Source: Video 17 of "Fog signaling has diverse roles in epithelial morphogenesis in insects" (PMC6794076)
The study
The authors test what the Fog signalling pathway does in early embryos of the beetle Tribolium castaneum by knocking down its components with RNAi and filming development. Fog is a secreted ligand, Mist its receptor and Cta (Concertina) a G-protein subunit acting downstream; the pathway is best known from Drosophila.

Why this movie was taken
It adds further examples of knockdown embryos to a companion movie that includes wildtype. Twelve eggs are shown, four per column, labelled at the bottom: Tc-fog RNAi (left), Tc-mist RNAi (middle), Tc-cta RNAi (right). There is no control in this movie. Double-stranded RNA was injected into the embryos; the text points to 3 µg/µL for this experiment. Green is GAP43-YFP, a cell membrane marker made transiently from injected mRNA. Each panel is an average intensity projection of one egg hemisphere from confocal imaging, anterior left and ventral down where this can be told. No clock or scale bar is visible; the methods give 2 to 10 min between frames and 25–32°C for such movies in general.

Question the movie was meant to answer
How does the cell layer at the egg surface form and develop after knockdown of each gene, and how do individual embryos compare?

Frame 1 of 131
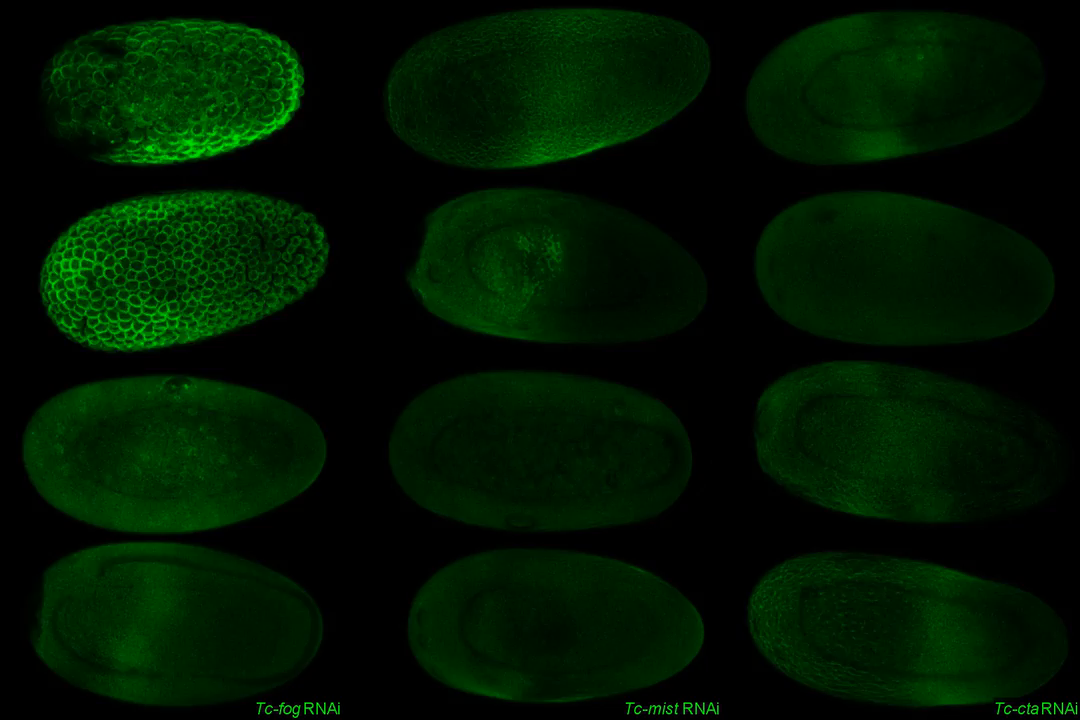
Each egg is an early Tribolium embryo, a yolk-filled cell whose nuclei normally multiply in shared cytoplasm and move to the surface. There the plasma membrane folds down around them and later closes beneath them, producing a single-layered blastoderm that goes on to form the serosa, an extraembryonic cover, and the germ rudiment. In Drosophila, secreted Fog acts through Mist and Cta to activate Rho and myosin, so that cells constrict apically and fold inward. Removing ligand, receptor or G-protein subunit here tests whether the beetle's surface layer needs the same pathway to form and develop.

The embryos start out of step. In the upper two Tc-fog RNAi eggs, GAP43-YFP outlines rounded membrane units over most of the surface, so membrane already surrounds many nuclei; whether these units are closed off from the yolk cannot be judged from a surface projection. Most other eggs show only faint, diffuse or finely textured signal, consistent with a surface not yet partitioned, or with little reporter made so far from the injected mRNA. One Tc-mist RNAi egg has a small central patch of brighter outlines. The differences between columns therefore probably reflect age and reporter level, and cannot yet be assigned to the genes.

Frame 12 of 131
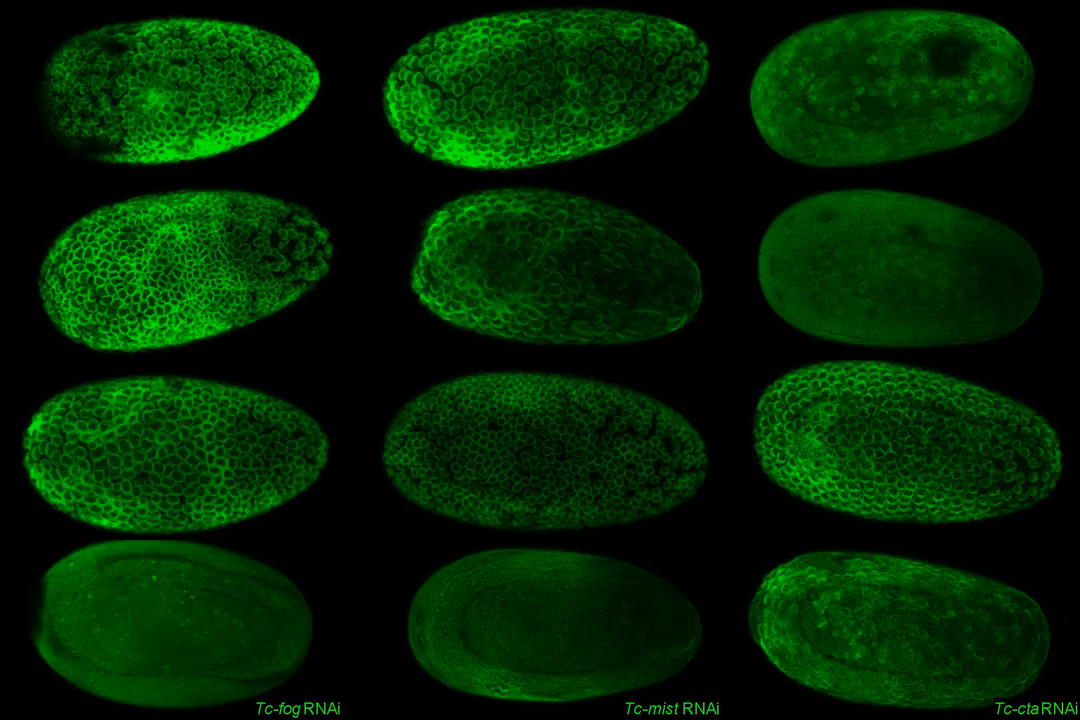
The embryos are partitioning their surface around dividing nuclei, so knockdown of any one of the three genes does not stop membrane from enclosing them. GAP43-YFP outlines now cover three Tc-fog, three Tc-mist and one Tc-cta RNAi egg; the remaining eggs show diffuse signal or patchy, incomplete outlines. This supports the idea that the earlier contrast between columns mostly reflected age and reporter level.

In the third Tc-fog and third Tc-cta eggs, broad polygons give way to smaller, more numerous units from one time point to the next, about 20 min apart by the clock of the companion movie, which shows one of these embryos. Such rapid subdivision fits near-synchronous nuclear divisions, with new membrane furrows forming between daughters.

Packing is uneven. Units round up and separate over nearly the whole first Tc-fog egg and most clearly at the posterior of the second; fissures cross the middle and posterior of the third Tc-mist egg. Weak lateral adhesion or incomplete furrows could explain this, but the wildtype companion embryo also rounds up and shows gaps near both poles during its early divisions, so gaps at this stage are not in themselves a knockdown effect.

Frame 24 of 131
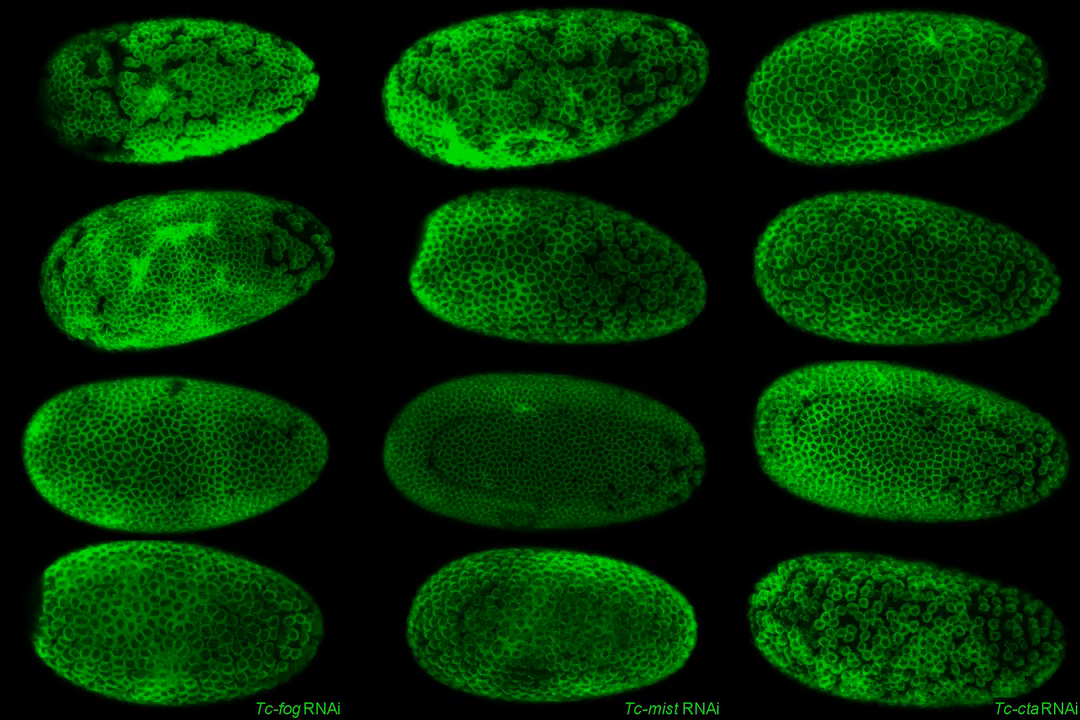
All twelve embryos have now divided their surface into membrane-bounded units, including those that looked diffuse before, so knockdown of *fog*, *mist* or *cta* delays this step at most.

The gaps come and go as the units subdivide. In the third *Tc-mist* egg, rounded units separate, flatten into a closed sheet of broad polygons, then give way to much smaller ones, with gaps only at the posterior; the third *Tc-cta* egg follows a similar sequence. Probably the cortex draws in around each nucleus, relaxes during mitosis, then furrows between daughters. Early gaps can therefore be reversible, which weakens permanent loss of adhesion as their explanation.

Other layers have not stayed closed. The first *Tc-fog* egg keeps branching fissures, while the first *Tc-mist* and fourth *Tc-cta* eggs closed up and then opened widely. Weak adhesion or incomplete basal closure could let contracting units pull apart, but several siblings remain nearly continuous, so age, knockdown strength or injection damage may contribute.

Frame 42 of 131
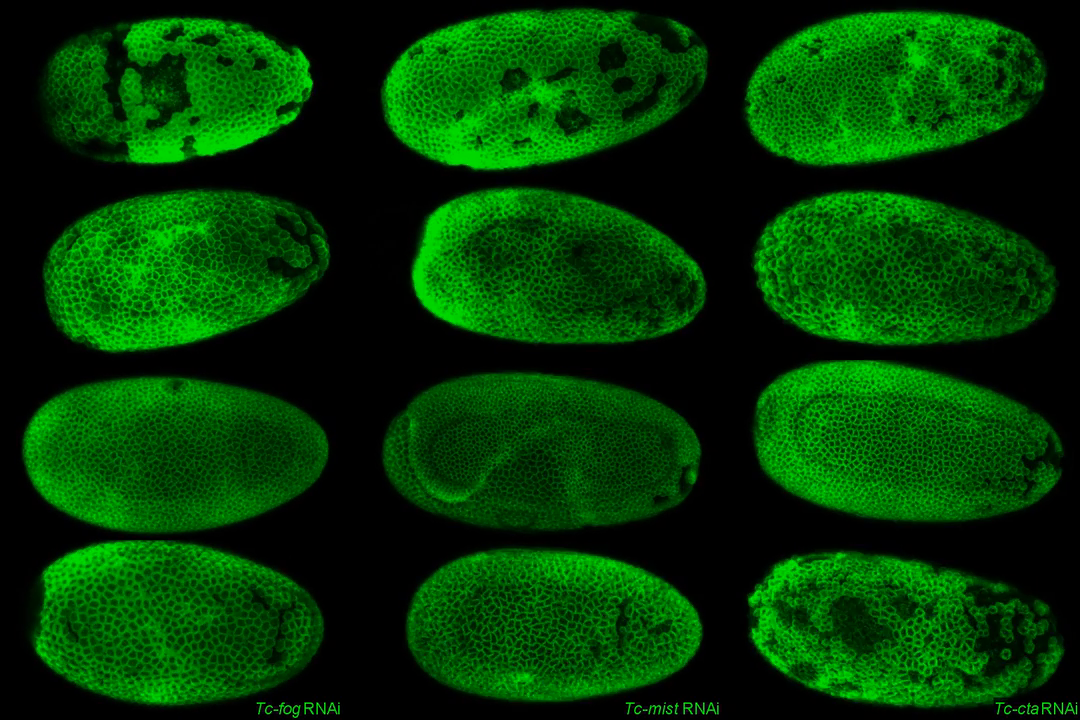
The surface layers have gone through another round of division, and in many eggs they now sort into tightly packed sheet interrupted by lasting holes. The second *Tc-mist* egg closes its posterior gaps, flattens into broad polygons, then subdivides into much smaller units, and posterior gaps reappear. This repeats the reversible cycle described earlier.

In the first *Tc-fog* and first *Tc-mist* eggs, many ragged fissures resolve into fewer, larger openings bordered by close-packed cells. That fits cells adhering and pulling together laterally, so adhesion is not lost everywhere. The fourth *Tc-cta* egg closes briefly over its anterior and middle only, reopens as its units subdivide, and keeps isolated rounded units at the posterior throughout. Holes are often posterior in all three columns, perhaps because cells there are sparser or less firmly anchored. Incomplete basal closure remains possible but is not visible here.

The third *Tc-fog* egg stays nearly continuous, so severity varies within a knockdown. In the third *Tc-mist* egg, small cells appear first toward both ends and spread inward over about 40 min, leaving a shrinking central region of still-broad cells. Apical area falls by about half behind each front while the central cells keep theirs, which fits a wave of division rather than mere contraction. The bright curved ridge marks the anterior front, where packed cells may also buckle.

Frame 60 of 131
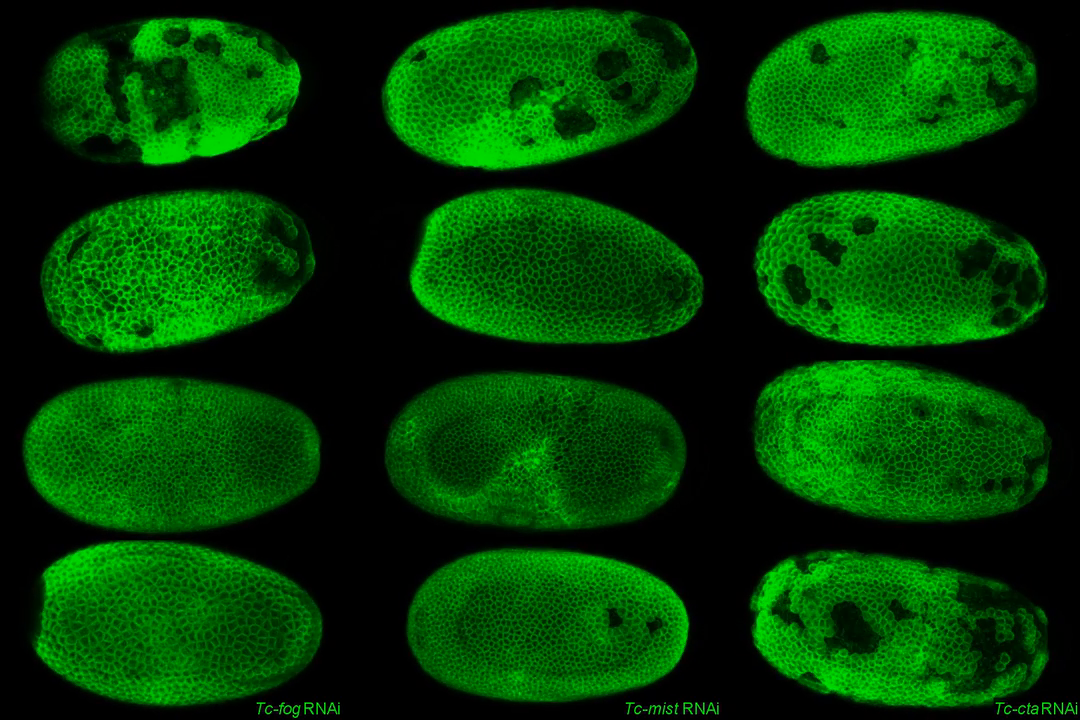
The cells now pull together into coherent sheets, so scattered small gaps either narrow, seal or merge into a few discrete holes. This is clearest in the second *Tc-cta* egg, where loosely packed rounded units become a tight sheet with several large, smooth-edged openings. Lateral adhesion and cortical tension would produce this; where the layer is already discontinuous, tension would widen the breaks. Incomplete basal closure could have left those weak points, but remains untested here.

Other layers repair: the fourth *Tc-fog* egg closes its posterior gaps without evident subdivision, and the second *Tc-mist* egg narrows its own without fully sealing the crevices at the pole. The fourth *Tc-mist* egg subdivides within a single time step, halving apical area, yet keeps two compact holes, so holes can outlast a division.

In the third *Tc-mist* egg, the two division fronts have met. The last broad cells lie in a triangular wedge between packed bands, and the wedge crowds as the posterior holes disappear and the posterior pole draws back. Tissue contraction or buckling could explain this; early germ-rudiment condensation is possible but cannot be confirmed.

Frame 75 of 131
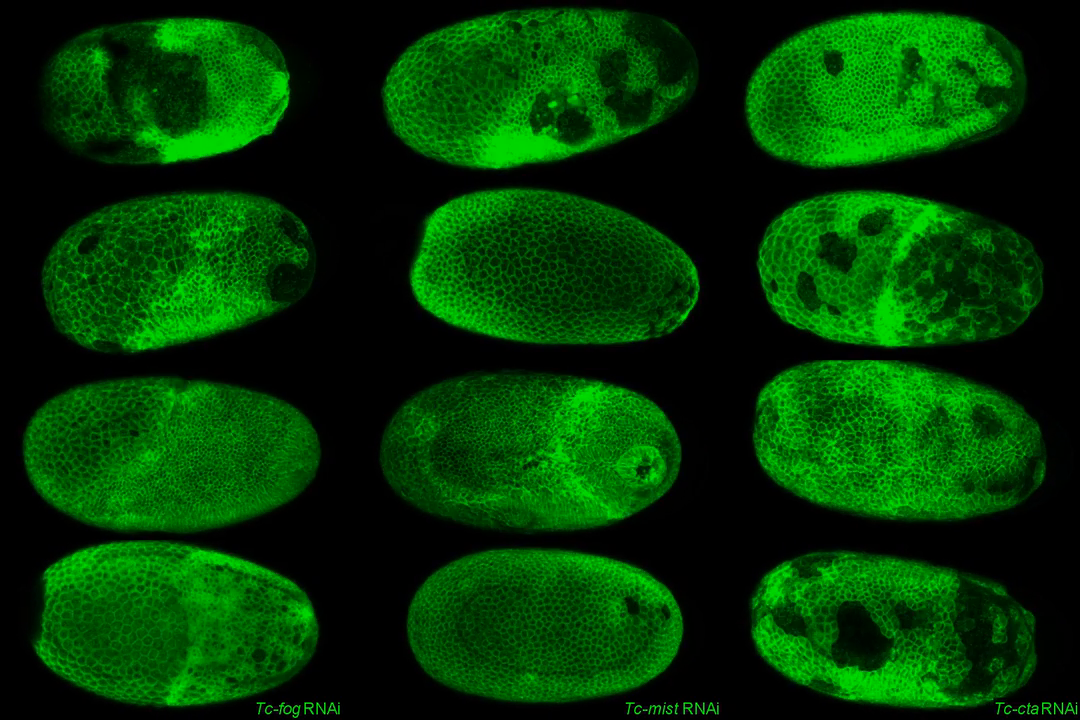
The embryos now divide into two tissues along the long axis. In the second and third *Tc-fog* and first *Tc-mist* eggs, anterior cells become broad polygons while cells behind an oblique border stay small and packed, fitting flattening serosa in front of condensing germ rudiment. In the third *Tc-fog* egg posterior apical area falls by roughly 40% while anterior cells broaden; the wildtype companion embryo also shrinks its posterior cells and not its anterior ones, so knockdown does not abolish this regional difference. Its posterior pole flattens, as in wildtype, but no pit follows there.

The third *Tc-mist* egg strengthens the condensation reading: its crowded patch resolves into an oblique band, and a small posterior dimple develops into a rimmed pit ringed by cells. This is probably posterior invagination, the start of amniotic folding, with local hole closure an alternative. Residual Mist, or Fog-independent forces, could drive it.

Damaged layers fare worse. In the second *Tc-cta* and fourth *Tc-fog* eggs, posterior apical area halves within about 20 min as a sharp border appears; the *Tc-cta* sheet behind it then stretches and breaks into clusters, and many gaps open in the *Tc-fog* one. Posterior division, contraction or both would fit, since the serosa spreads without dividing (PMC7645651). The crevices at the posterior pole of the second *Tc-mist* egg widen again.

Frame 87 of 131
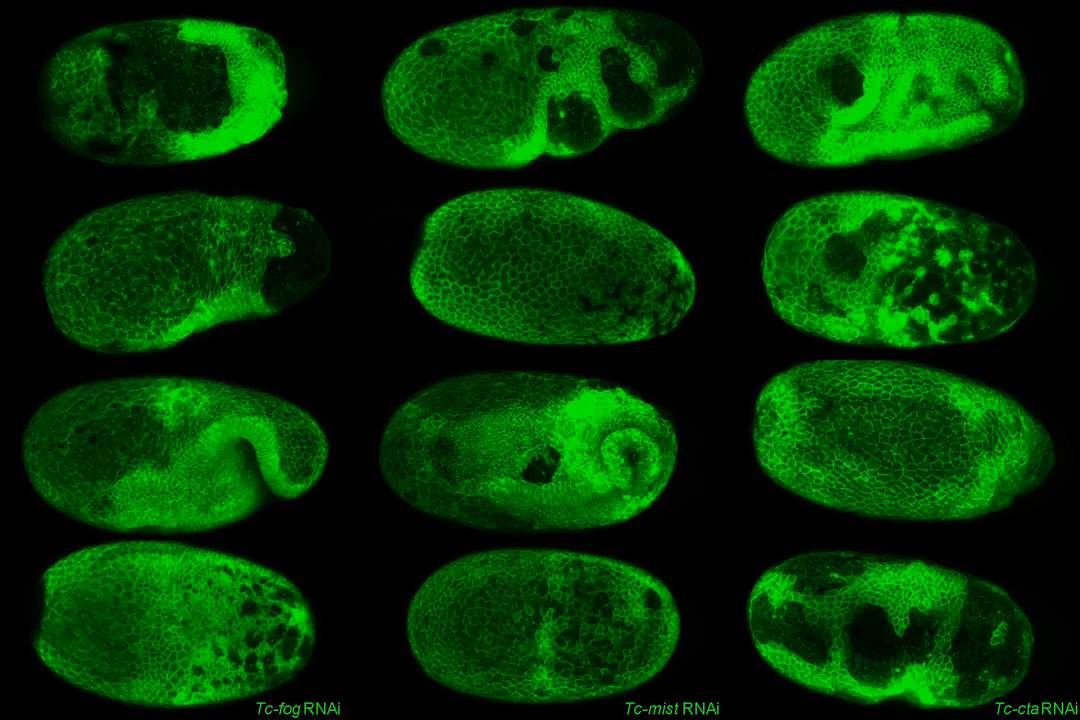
The germ rudiments now condense and bend strongly while the anterior cells spread. In the third *Tc-fog* egg, a shallow ventral dent deepens rapidly near the posterior into an arch of packed tissue, with broader cells over the curled tip. Knockdown has therefore not abolished large-scale folding here. Residual Fog, or forces from condensation and serosal spreading, could drive it; buckling is possible, and a projection cannot show whether this equals normal invagination.

The third *Tc-mist* egg widens its pit into a raised ring, favouring folding over hole closure, although a tear opens just anterior to it. The first *Tc-cta* egg now separates broad anterior cells from a wrinkled, packed rudiment.

Condensation also exposes weak points: holes enlarge in the first *Tc-fog* and first *Tc-mist* eggs. The fourth *Tc-mist* egg repeats the band-then-posterior-gaps sequence, making random tearing less likely. Its cells show no subdivision as they come apart, and if anything broaden slightly, so this layer can break without a fresh division; failing contacts or rising tension fit better. In the second *Tc-cta* egg, posterior cells clump into islands, so they still cohere locally. The third *Tc-cta* egg's holes leave view as broad cells spread.

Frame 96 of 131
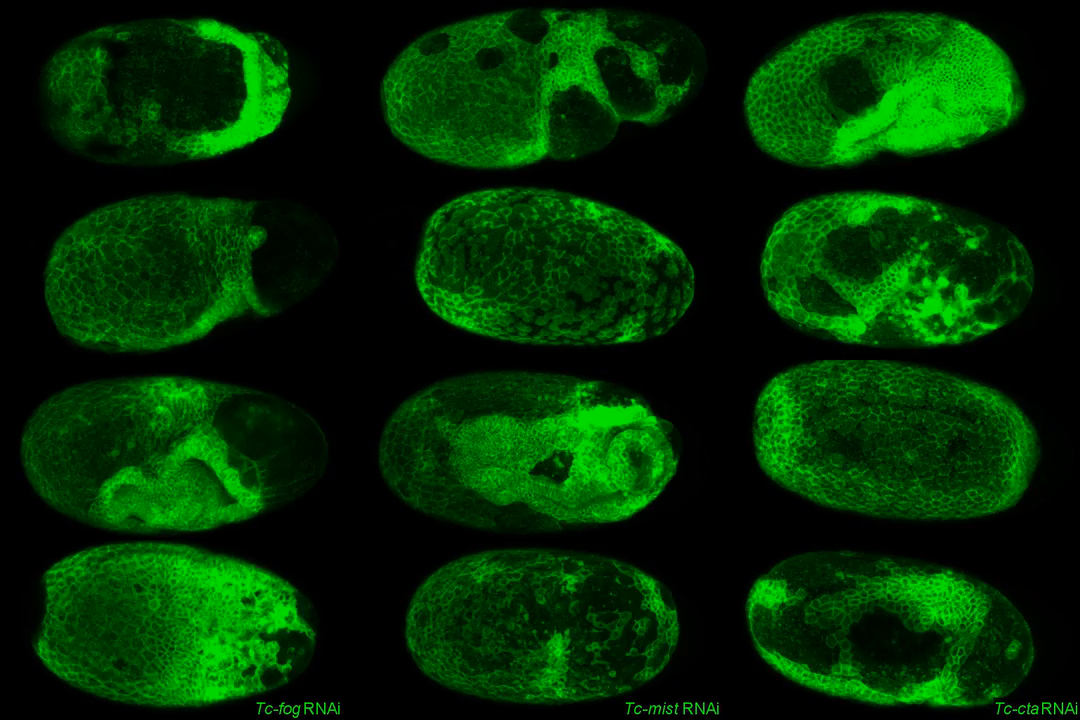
The germ rudiments keep contracting, and weak sheets now fail under that load. In the third *Tc-fog* egg the posterior broad cells thin and draw back within about an hour, baring the pole, while the arch collapses into a scalloped, packed strip. Its earlier bend may therefore have been buckling or retraction rather than invagination. The second *Tc-fog* egg's free edge also pulls anteriorly, as expected for a tense sheet without posterior attachment.

Where the layer holds, morphogenesis continues: the first *Tc-cta* rudiment compacts, and the third *Tc-mist* rudiment narrows into a dense plate, probably as serosa spreads around it, though its pit does not clearly deepen.

The second *Tc-mist* egg loses its closed polygon pattern within about 40 min: posterior gaps extend forward and a second disrupted area opens near the anterior. Neither it nor the fourth *Tc-mist* egg, whose gaps keep growing instead of resealing, shows its units getting smaller first, so lasting adhesion or basal-closure defects are more plausible than a division. In the second *Tc-cta* egg, a second anterior hole widens while posterior islands merge ventrally, showing that cells still cohere locally.

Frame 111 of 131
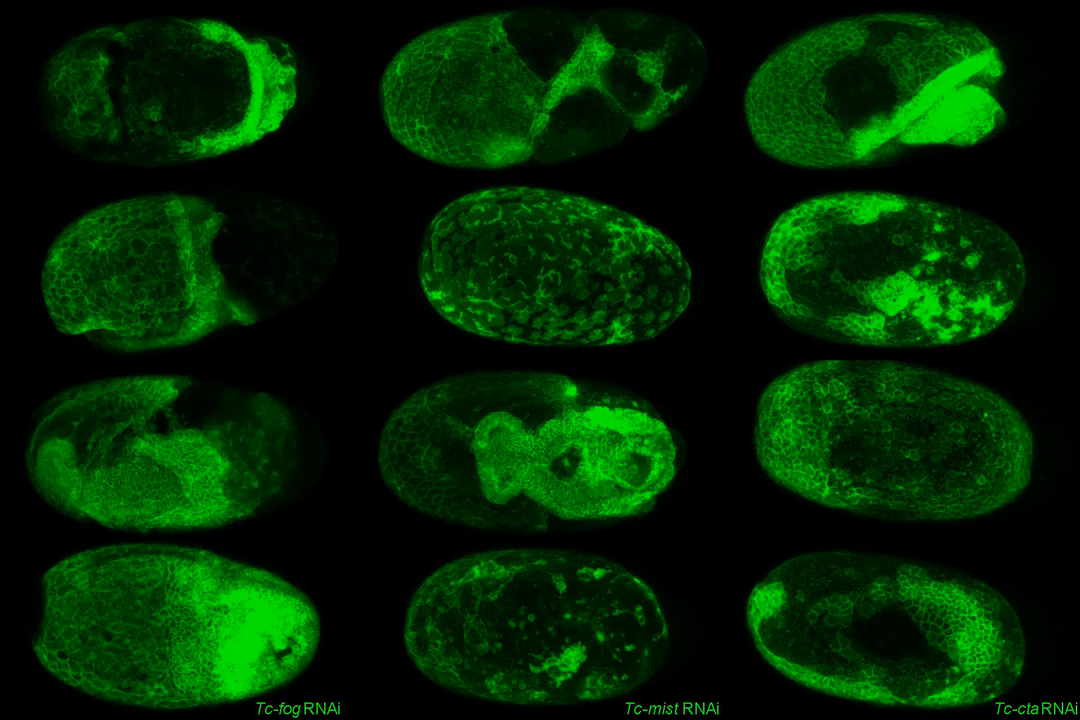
The embryos now separate into those whose epithelium still transmits force and those whose layer falls apart. The third *Tc-mist* rudiment narrows behind two broad anterior lobes, as expected for a germ band forming head lobes, and its internal tear shrinks. Condensation and head patterning can therefore proceed under this knockdown, perhaps with residual Mist. In the first *Tc-cta* egg, the posterior end blunts, then a deep cleft rapidly splits the packed rudiment; folding or buckling fits, but a projection cannot show internalisation.

Tension also closes small holes: the fourth *Tc-fog* egg gradually seals nearly all its posterior gaps, so the break-up noted earlier was largely reversible. The first *Tc-mist* egg loses small anterior holes while larger ones persist between taut bridges.

In the third *Tc-fog* egg, the dorsal sheet tears and wrinkles as the rudiment unfolds toward the anterior, probably releasing stored tension. The second *Tc-fog* sheet buckles into a transverse fold. The second and fourth *Tc-mist* layers lose further continuity without resealing, supporting lasting adhesion or basal-closure defects.

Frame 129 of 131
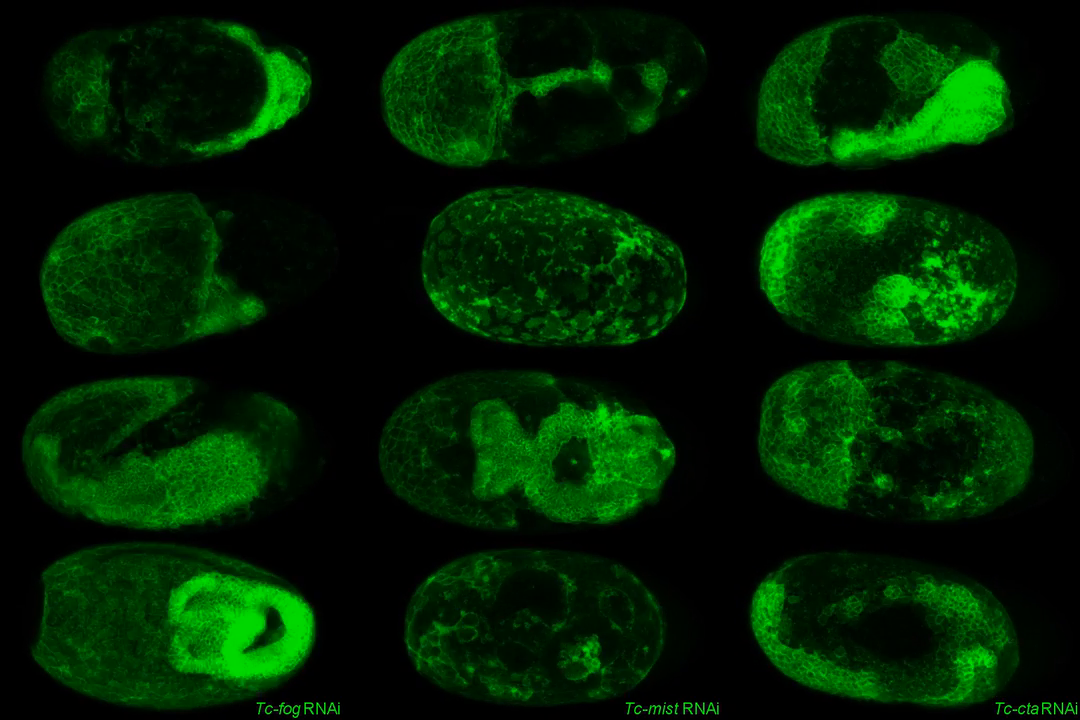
The embryos resolve further into those that complete folds and those whose tense sheets rupture. The fourth *Tc-fog* rudiment, a diffuse packed cap, sharpens within about an hour into paired anterior lobes and a thick horseshoe rim around a deepening posterior slit. This fits head-lobe formation and amniotic folding, so these movements can still occur under this knockdown, probably with residual Fog or Fog-independent forces. The slit develops where the last posterior gap remained, so it may be partly a hole with an inturned edge.

In the third *Tc-cta* egg, the thin layer behind the anterior cells opens progressively over one to two hours, and the anterior sheet gathers behind a ragged free edge while leftover cells clump. Its earlier loss of holes was therefore not stable repair. The first *Tc-cta* cleft disappears as the rudiment compacts, favouring temporary buckling, while its dorsal hole widens and isolates a patch of broad cells.

The first *Tc-mist* egg's bridge thins to a strand, consistent with tension. The third *Tc-mist* egg's posterior pit is lost from view by closure or covering, and its internal tear widens again, past its earlier size, so its partial closure was reversed as the rudiment kept contracting.

